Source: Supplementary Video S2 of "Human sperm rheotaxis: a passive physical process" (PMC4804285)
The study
The authors film motile human sperm, purified by swim-up, in a thin layer of medium in a petri dish. A micropipette on a syringe pump generates laminar flow (about 90 µm/s), and they ask how sperm orient relative to flow (rheotaxis) and whether active sensing is involved.

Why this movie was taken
It is the calcium imaging part of the study. Sperm are loaded with the dye Fluo-4 AM (grey-scale, brighter when intracellular calcium rises; excited at 488 nm, recorded at 520 nm). Single panel, 20× objective, focused about 10 µm above the dish bottom. The paper gives 20 frames per second for fluorescence recording; the movie's playback speed is not stated. Sperm moving in and out of focus can also change brightness. A red arrow labelled "flow direction" points right in the first frame and is absent from the last; whether its display marks flow switching on or off is not stated. No clock or scale bar is visible in the two frames seen.

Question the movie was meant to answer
How do the swimming direction and the calcium signal of sperm behave under fluid flow?

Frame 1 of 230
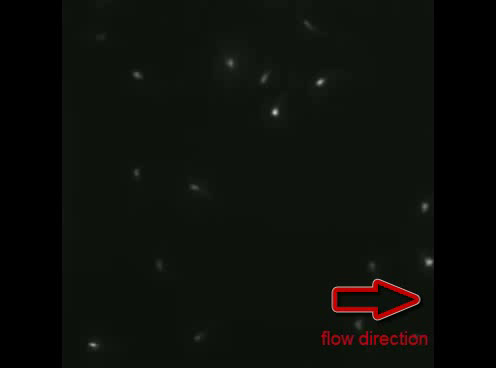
Each human sperm here is a self-propelled cell: a head carrying the DNA, a mitochondria-bearing midpiece, and a long flagellum whose dynein-driven beat pushes it forward. Calcium tunes that beat. In human sperm, entry through CatSper channels in the flagellum, together with stores at the neck, is known to change beat asymmetry and turning. Other work shows that sperm near a surface tend to swim against flow. Shear can do this passively, by swinging the tail downstream while the head is held near the wall, or the cell might sense flow and steer through calcium. This experiment tests these alternatives: active sensing could predict a Fluo-4 change as cells reorient, whereas passive turning needs none.

At this moment about sixteen sperm are scattered singly, their signal mostly confined to the head and probably the neck. Head brightness differs several-fold between cells, which may reflect resting calcium, but also dye loading and focal depth. Long axes vary, so the population is not tightly aligned; a few cells show a faint streak, probably the proximal tail, trailing obliquely downstream, hinting that those heads point partly upstream. The arrow gives the flow direction, but one frame cannot show swimming, the flow's onset or any calcium response.

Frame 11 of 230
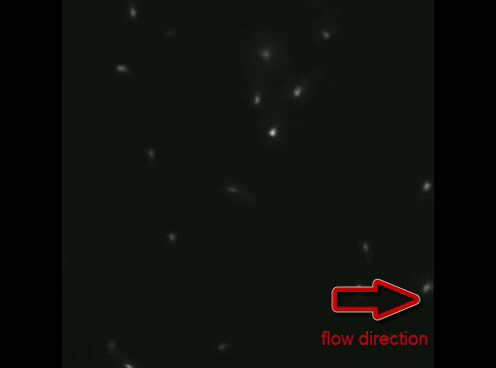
Fluid begins to carry many of these sperm partway through this interval, so they now move under both their own beat and drag, which suggests that flow starts or strengthens here. Several cells barely shift or edge upstream at first, then drift downstream together. The clearest is the mid-field sperm whose faint tail points downstream: it is carried tail-first, so drag must be outrunning its propulsion. The faintest cell, near the inlet side, travels farthest downstream, probably because it is higher in the flow. Others still swim across the stream, and at least two make net upstream progress, so there is no common heading yet.

No synchronous Fluo-4 rise accompanies this drift. The brightest head stays bright, while two drifting heads dim and blur, more likely from leaving focus than from calcium loss. One upstream swimmer's head changes shape and brightness, which may reflect rolling. Drift without a shared calcium change fits passive transport, but does not yet test sensing during reorientation.

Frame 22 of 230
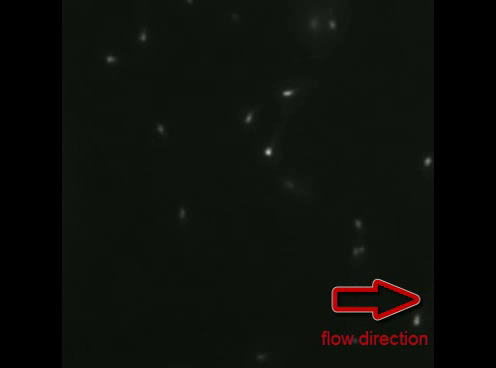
The sperm now behave as two groups, probably because drag depends on height above the dish. The dim, blurred cells, including the mid-field tail-downstream sperm, are swept far downstream at about twice a typical swimming speed, as expected for cells higher in the faster flow. Most of the sharper cells hold their ground, swim across the stream or gain upstream.

Among them, the upper mid-field sperm swings its head from steeply oblique to nearly parallel with the flow, its faint tail downstream, and edges upstream. This sperm already advanced mostly upstream before the drift began, with its head tilting both ways, so part of the swing is probably rolling and it is only a candidate flow-driven turn. Its bright neighbour and the cell beside it also make slight upstream progress while crossing, tails trailing obliquely downstream. Shear swinging the tail around a head held back near the surface could do this, although active steering could give the same posture.

The swinging sperm's Fluo-4 signal dims briefly and recovers, probably through rolling or focus, without a sustained rise. The brightest head stays steadily bright. No calcium response accompanies the swing, although one cell cannot exclude a small flagellar signal.

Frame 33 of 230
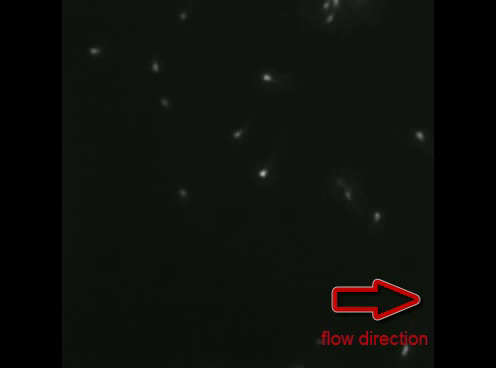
A sperm now makes the first turn that changes its path: near the outlet edge, it first swims straight across the stream, then tilts its head upstream and begins to gain ground. This is the second visible head swing, but the clearer one, because a crossing path bends against the flow. The upper mid-field sperm keeps advancing upstream, its tail downstream, as does the sperm nearest the inlet. Cells crossing toward opposite sides both make upstream progress, so no single lateral direction is favored yet. Several others still slip slightly downstream as they cross, and the dim, blurred cells are still carried away.

The upper mid-field swimmer's Fluo-4 signal flickers repeatedly while its head changes outline, which strengthens rolling as the cause. The second turning sperm's signal stays almost level through its turn, and the brightest head stays bright while crossing. The turn therefore fits passive tail alignment by shear, though a small flagellar calcium signal could escape detection.

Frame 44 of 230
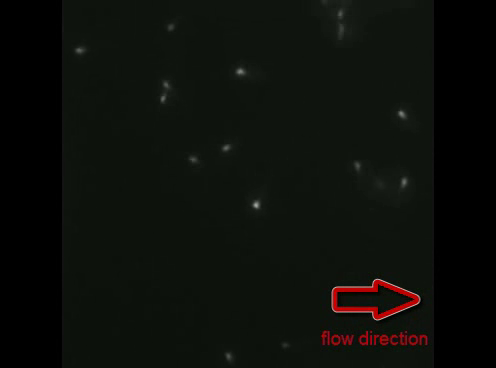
About half of the sperm now make upstream progress, and they do not share one heading. The upper mid-field sperm, the sperm nearest the inlet and a dim cell at the lower edge run almost directly against the stream. The second turner, near the outlet, keeps rotating its path and gains ground while still crossing. A mid-field sperm starts lowering its steep angle toward the flow axis late in the interval, though one rolling head makes a weak case for a turn.

The brightest sperm mostly crosses, with little upstream gain. Others cross in the opposite direction and slip downstream, so shear has probably not yet swung their tails fully round. Two crossing sperm near the inlet pass very close and keep their courses, so this encounter, at least, turns neither cell.

The upper mid-field swimmer's Fluo-4 signal blurs and recovers again without any turn, as rolling or focus would produce. Upstream swimmers show no shared, sustained rise, so continued alignment still needs no global calcium signal.

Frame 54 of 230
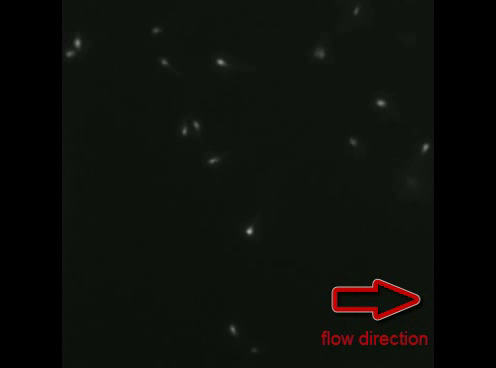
The second turning sperm, near the outlet, keeps rotating onto the flow axis: its path, diagonal in the previous interval, now lies about 30 degrees from directly upstream and flattens further at the end. This gradual turn, spread over tens of frames, is what shear rotating the tail around a surface-held head would give. Its Fluo-4 signal stays level throughout, although a brief flagellar signal might not reach the head.

Head tilt alone is a poor guide to heading. The upper mid-field sperm's head tilts obliquely, yet its path stays close to the upstream axis, so the tilt is probably rolling as its beat competes with shear. Its signal blurs and dims, then recovers. The dim lower-edge sperm makes the greatest upstream gain, so fast swimming needs no bright head signal.

The brightest sperm still mainly crosses with steady fluorescence. Two other crossing sperm meet mid-field, moving in opposite directions, and a hazy cell near the outlet is still carried away. Shear thus biases headings without yet overriding every cell's propulsion.

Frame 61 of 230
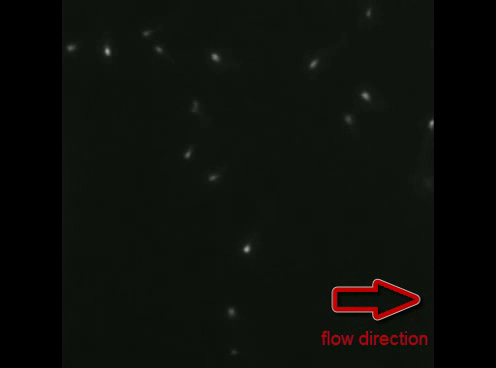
The sperm keep a loose upstream bias rather than sharing one heading, as expected if each cell's beat and roll work against shear. The dim lower-edge sperm still swims almost straight upstream and makes the greatest gain. The second turner, near the outlet, advances almost as fast on a path now only about 20 degrees off the flow axis. Its head outline tilts obliquely, but the path does not follow, so the tilt reflects rolling and the rheotactic heading holds.

The two sperm that met mid-field separate without either reversing, and the one swimming toward the brightest cell tilts its head a little upstream as shear begins to act. A bright sperm near the inlet lies across the stream and is carried downstream.

Fluo-4 in that drifting cell swings up and down by about a quarter from image to image, and the departing mid-field partner fades as its outline blurs. Such rapid flicker is known in free-swimming, rotating human sperm [PMC8812456], so rolling or focus explains it better than calcium. The brightest cell keeps crossing with a steady signal, so no shared calcium response accompanies these course changes.

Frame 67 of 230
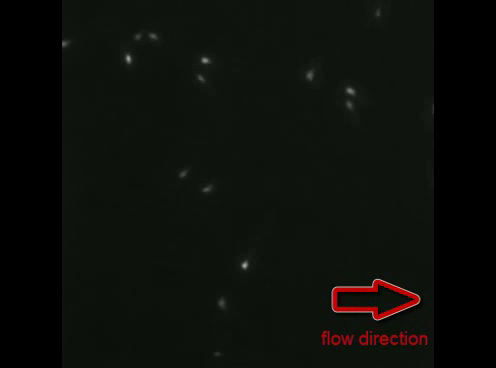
Upstream gain now depends mainly on how far each sperm has swung onto the flow axis, consistent with shear acting on each cell separately. The dim lower-edge sperm and the second turner near the outlet gain most, the latter still slightly oblique. The sperm nearest the inlet is leaving the field upstream. Cells lying more across the stream gain little: the brightest sperm keeps crossing, and the bright one near the inlet, almost perpendicular to flow, is again carried downstream.

The mid-field sperm heading toward the brightest cell now recovers some upstream ground. Its head lies closer to the flow axis at the end, a probable partial turn, though rolling could exaggerate it. Several crossing sperm pass close to upstream swimmers with no obvious deflection.

Fluo-4 in the turning cell shows no rise, and its former partner blurs, then sharpens while still crossing, which favors focus or rolling. A head signal could still miss flagellar calcium.

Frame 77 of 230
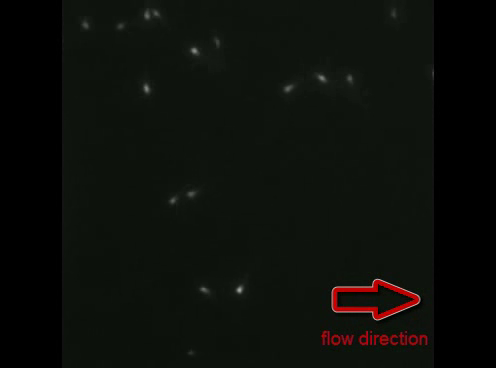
Two more sperm now swing toward the flow axis, and their paths follow. On the outlet side of the upper field, a sperm that was mainly crossing, its tail streaming obliquely downstream, flattens its angle midway and then gains ground faster upstream. Below mid-field, the sperm passing the brightest cell tilts more gradually, from nearly perpendicular to shallow. Neither shows a sustained Fluo-4 rise, so shear swinging the tail remains sufficient, though a brief flagellar signal could be missed.

The probable partial turn in the earlier mid-field sperm gains support: it now moves more upstream than across, although its head angle wavers, as rolling would produce. The second turner and dim lower-edge sperm still gain most, while the sperm nearest the inlet leaves upstream.

Cells lying across the flow resist drag less effectively. The bright sperm near the inlet drifts downstream while crossing, its Fluo-4 blurring then recovering without a change of course. Another cell entering near the inlet is also swept downstream.

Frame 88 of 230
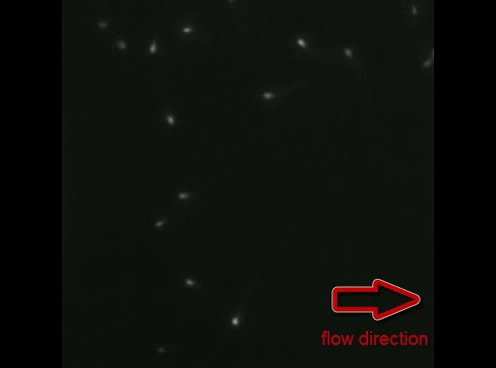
Shear alignment stays piecemeal, with each sperm's gain still set by its heading, height and beat. In the upper field toward the outlet, one sperm lets its oblique head waver, then lie almost along the flow with its tail downstream, and advances upstream. The uppermost of the two close neighbours below it, mid-field, flattens similarly but gains slowly, while its partner advances obliquely. The dim lower-edge sperm remains the fastest upstream.

Head angle alone can mislead: a sperm in the upper inlet half ends with its head flat to the flow, yet its path still mainly crosses, probably because the head rolls. The bright sperm near the inlet and another above it cross while drifting downstream, and the blurred cell near the outlet is still carried away.

Fluo-4 in the flattening sperm blurs and recovers without a lasting rise, as rolling or focus would produce. The brightest cell keeps crossing with a steady signal. Passive alignment therefore remains sufficient, although flagellar calcium is unresolved.

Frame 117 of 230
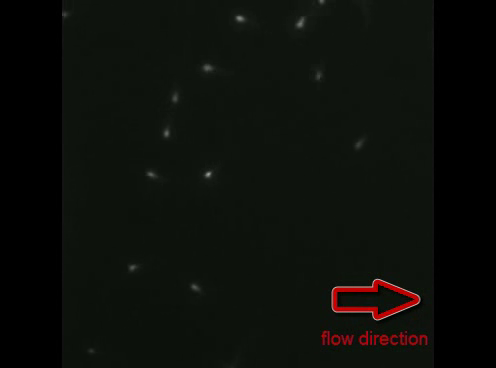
The bright sperm near the inlet finally reorients: its nearly perpendicular head tilts obliquely upstream, with its tail trailing downstream. Crossing stops just then, and the cell keeps drifting downstream, so alignment alone does not guarantee rheotactic progress. The strong Fluo-4 flicker it showed while rolling also dies down, so its beat has probably weakened. Its signal, once steadier, returns only to the level it had before the turn, so no calcium rise accompanies the turn itself.

The mid-field sperm nearest the arrow first gains upstream, then slips back with its head still near the flow axis, strengthening that distinction. The dim lower-edge sperm and the two aligned swimmers in the upper field advance steadily. The brightest sperm crosses out of view, its signal steady.

Near the inlet, two sperm almost touch and pass; one then drifts downstream more slowly, although flow or height could explain this as well as contact. A dim, blurred sperm near the outlet advances obliquely upstream, so blur does not always mean downstream transport. No shared calcium rise appears.

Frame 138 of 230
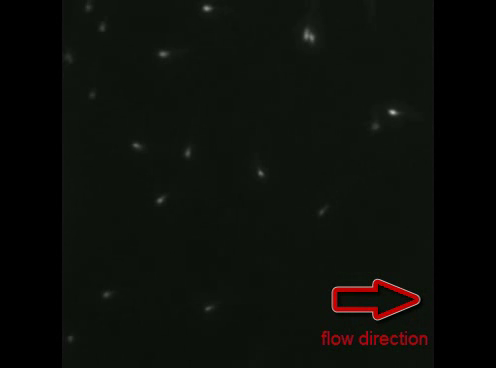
The sperm keep sorting by whether alignment also brings net thrust, and new cells arrive from both ends. A bright sperm enters from the outlet edge, its oblique head settling onto the flow axis as it gains ground, while a dim one, its faint tail partly upstream, is swept past it. Several dim cells are carried in near the inlet. One crossing sperm there tilts its nearly perpendicular head obliquely upstream and then begins to gain, without a sustained Fluo-4 rise.

The bright sperm near the inlet loses its turn: its head swings back through perpendicular while it drifts downstream without crossing. Its Fluo-4 flares mid-interval, peak up by about half, and then collapses within about four frames as that swing proceeds. The head's total signal rises too, so refocusing alone fits poorly; a brief calcium spike is possible, but so fast a fall suits a rotating head better. Rheotaxis does not follow.

Near the lower edge, another head rotates through the flow axis and slips downstream, so alignment can overshoot. Near the top, one sperm overtakes its neighbour with both tails trailing the same way; their heads overlap, and the overtaken cell stops crossing during the overlap. Contact could have halted it, but this is one case. No shared calcium response appears.

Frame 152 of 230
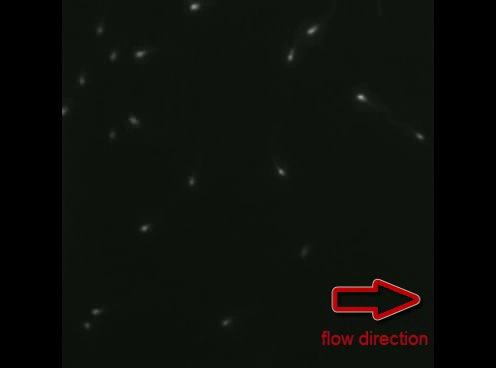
Heading, and not brightness, still decides which sperm hold against the stream, but the balance has shifted: most visible sperm now move downstream, partly because earlier upstream swimmers have left and newcomers lie across the flow. The bright sperm from the outlet keeps gaining upstream, with its head tilting off the flow axis again. The dim cell it passed is carried out downstream, probably helped by its own beat, since its tail trails upstream. In the upper inlet half, an aligned sperm swims straight upstream, while four dimmer sperm near the inlet, lying steeply across the flow, cross the same way and slip downstream.

Of the two sperm near the top, the overtaking cell moves clear with its tail still trailing behind it. The overtaken one does not resume swimming: its head stops rocking, its Fluo-4 stops flickering, and it drifts slowly downstream. The mid-field sperm that lost its turn now points partly downstream and drifts in the same unrocking way, with nearly steady Fluo-4. Other heads blur and recover, including the outlet sperm's, and the departing dim cell sharpens; rolling or focus suffices, and no shared calcium rise appears.

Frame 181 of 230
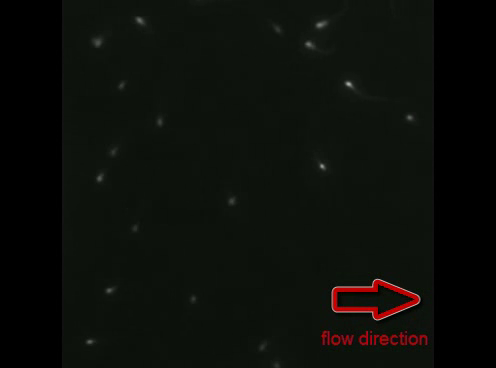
One of the two sperm near the top now makes the clearest quick turn: early in the interval its head swings from steeply cross-stream to upstream, and its tail comes to curve downstream. That is the posture expected if shear swings the flagellum around a held-back head. The cell still slips slowly downstream, as does its neighbour.

The bright sperm from the outlet gains upstream, then comes to a standstill. Its head stops rocking, its Fluo-4 flicker falls to almost nothing, and its long tail holds one bent shape, curved downstream, which suggests that the beat itself has weakened or stopped and that drag alone is not to blame. A smaller sperm behind it enters upstream and halts in the same way. Elsewhere swimmers continue: the dim, blurred sperm beyond mid-field advances obliquely, the aligned sperm in the upper inlet half slows but still gains, and late on a crossing sperm beside it swings upstream. Near the inlet, oppositely crossing sperm pass closely without reversing.

The turning cells show no sustained Fluo-4 rise. The downstream-pointing mid-field cell, drifting without rocking, begins to brighten slightly, by about a sixth. Passive alignment remains sufficient for the turns, although flagellar calcium is unresolved.

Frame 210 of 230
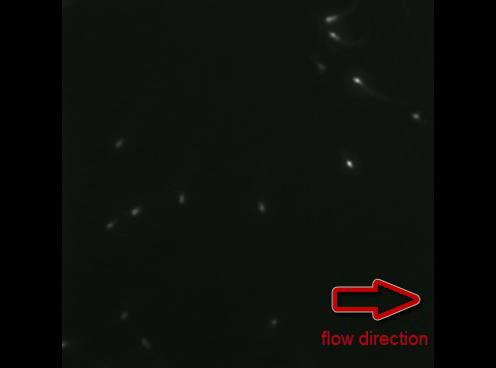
The downstream-pointing mid-field sperm now gives the best candidate for a calcium rise: its Fluo-4 peak climbs steadily by about half while its head neither rocks nor changes apparent size. Refocusing would sharpen the spot without raising its total signal, yet the total rises too. This cell is drifting without swimming, so the rise goes with lost propulsion and not with a rheotactic turn.

Alignment and propulsion also separate clearly elsewhere. Around the outlet side of the upper field, the bright sperm and the two near the top keep their heads partly upstream and their tails fixed in downstream bends, slipping at well under half a swimming speed with level Fluo-4. Meanwhile two sperm in the upper inlet corner and one below swim out upstream or obliquely upstream, with visibly active beating or rolling.

Turns go both ways. Of two inlet-side crossing sperm that pass very close, one then largely stops crossing, tilts obliquely upstream and drifts more slowly; shear could do this, but contact is possible. A mid-field sperm does the opposite, its head swinging through perpendicular to point slightly downstream. A dim sperm near the top, its tail trailing upstream, is carried down toward the bright outlet cell. The turning sperm show no sustained Fluo-4 rise.

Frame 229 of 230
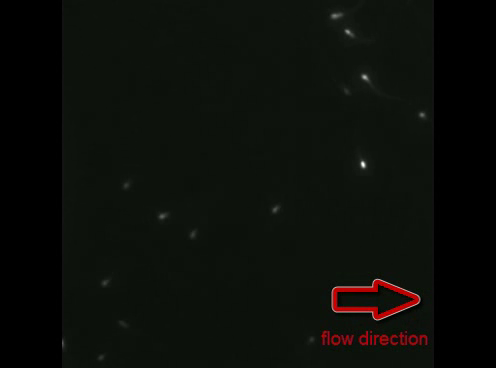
The downstream-pointing sperm's Fluo-4 keeps climbing and becomes the brightest head in view. Its climb has run for about 90 frames: the peak is now about two and a half times its level at the start, and the total head signal about twice. Its outline barely narrows and its head does not rock, so neither refocusing nor rolling accounts for this easily, and a real calcium rise is the likelier reading. The head swings slowly back toward perpendicular, but the cell only drifts, so no rheotaxis follows. Human sperm are known to show such isolated calcium rises, with changes in swimming [PMC8812456].

Turning elsewhere goes without it. A mid-field sperm makes the clearest turn: its head swings through perpendicular to point obliquely upstream, and its downstream drift slows sharply, as expected if shear swings the tail round. Its Fluo-4 shows no sustained rise.

Alignment still does not secure progress: the inlet-side sperm that had tilted upstream keeps drifting, as do the bright outlet cell and the two near the top, tails held bent downstream. Two oppositely crossing sperm near the lower inlet corner both gain ground. Overall, turns occur without a shared calcium signal, which favours passive alignment but cannot exclude brief flagellar signalling.

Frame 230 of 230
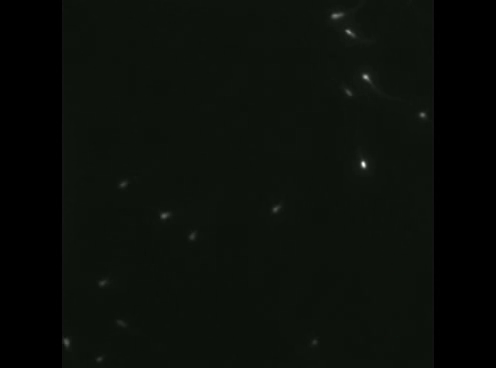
The sperm carry straight on from the previous frame, and this single step contains no turn and no calcium response. Beat and drag still compete. Near the inlet, two dim cells shift slightly upstream, while a sperm at the inlet edge and another near the lower edge move slightly downstream. The bright outlet-side cell and its neighbours barely move, their tails still trailing downstream.

The flow-direction arrow is gone, but no shared change in motion or posture accompanies it. The label also vanishes on the last frame of the companion rheotaxis movie, so it most likely marks the end of the annotation and not the end of flow.

Fluo-4 stays within its usual flicker, and the downstream-pointing sperm remains brightest. Its long climb, in a head that did not rock, stays the one likely calcium rise, and that cell did not swim upstream. Across the movie, turns without a shared Fluo-4 rise favour passive shear alignment, although brief flagellar signals cannot be excluded.

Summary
Each sperm pushes itself with its flagellar beat while flow drags on it. In human sperm near a surface, the tail samples faster flow than the head, giving a torque that turns the head upstream [PMC4031982]. About sixteen sperm begin with mixed headings (frame 1). Flow arrives or strengthens at about frame 8: cells near the dish shift downstream by roughly half a swimming speed, while blurred, higher cells are swept along at about twice a swimming speed. Turns follow gradually and one cell at a time. The clearest turner, near the outlet, rotates from straight across the stream to about 20 degrees from the axis between frames 22 and 67. About half to two thirds of the sperm gain ground up to about frame 130; after that most visible cells drift downstream. Part of that shift is turnover, but several cells come to a standstill: the bright inlet cell near frame 106, one near the top near 135, the other near 155, the bright outlet cell near 165 and a smaller one behind it near 178. Their heads stop rocking, and where the tail shows it holds a bent shape. Fluo-4 shows no shared rise. The displayed frames are unevenly spaced and many are repeats; the sizes of the steps suggest about 300 recording frames, or 15 s at 20 per second, though this is inferred.

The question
Under flow, these sperm tend to turn upstream individually, but not all do so and not all make progress. Turns at frames 22 to 67, 67 to 88, 152 to 181 and 210 to 229 occur without a sustained Fluo-4 rise, and bright and dim cells both swim upstream. The same dye does report calcium in these heads: in the paper's stimulated, hyperactivated sperm (Supplementary Video S4), the brighter heads become roughly two to four times brighter. Head and neck signal is also known to show calcium rises that begin in the flagellum [PMC8812456]. The movie therefore favours passive shear alignment over a cell-wide calcium response. It cannot exclude brief or weak flagellar signals, and the pre-flow baseline is only about seven frames. Nor does it test a permissive role: mouse sperm without CatSper1 are reported to fail at rheotaxis because they roll poorly [PMC5362262].

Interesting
First, orientation and thrust come apart. Several sperm keep their heads upstream and tails downstream while slipping slowly back (frames 135 to 230). I am confident that they stop advancing and rocking, and fairly confident that the beat weakens, because visible tails hold their bend. Cause is open: calcium, contact with a neighbour, sticking to the dish or damage from the excitation light. High-speed tail imaging with the light shuttered would separate these.

Second, one of these stalled sperm brightens for about 90 frames (roughly 140 to 229), its peak rising about two and a half fold and its total signal about twofold with little change in width. A real calcium rise is likely, since refocusing should not raise total signal, though a slow tilt or a dying cell remains possible. It is the same cell that abandoned its turn and flared briefly near frame 126. A calcium-insensitive reference dye and a viability stain would test this.

Third, the fast flicker itself carries information. Several heads vary by 10 to 25 percent between images while rocking and swimming, and by 1 to 2 percent once stalled, matching the contrast reported between free-swimming and immobilised human sperm [PMC8812456]. Some steady swimmers also flicker little, so this is a supporting sign of rolling, not proof. Comparing flicker with directly filmed rolling would calibrate it.

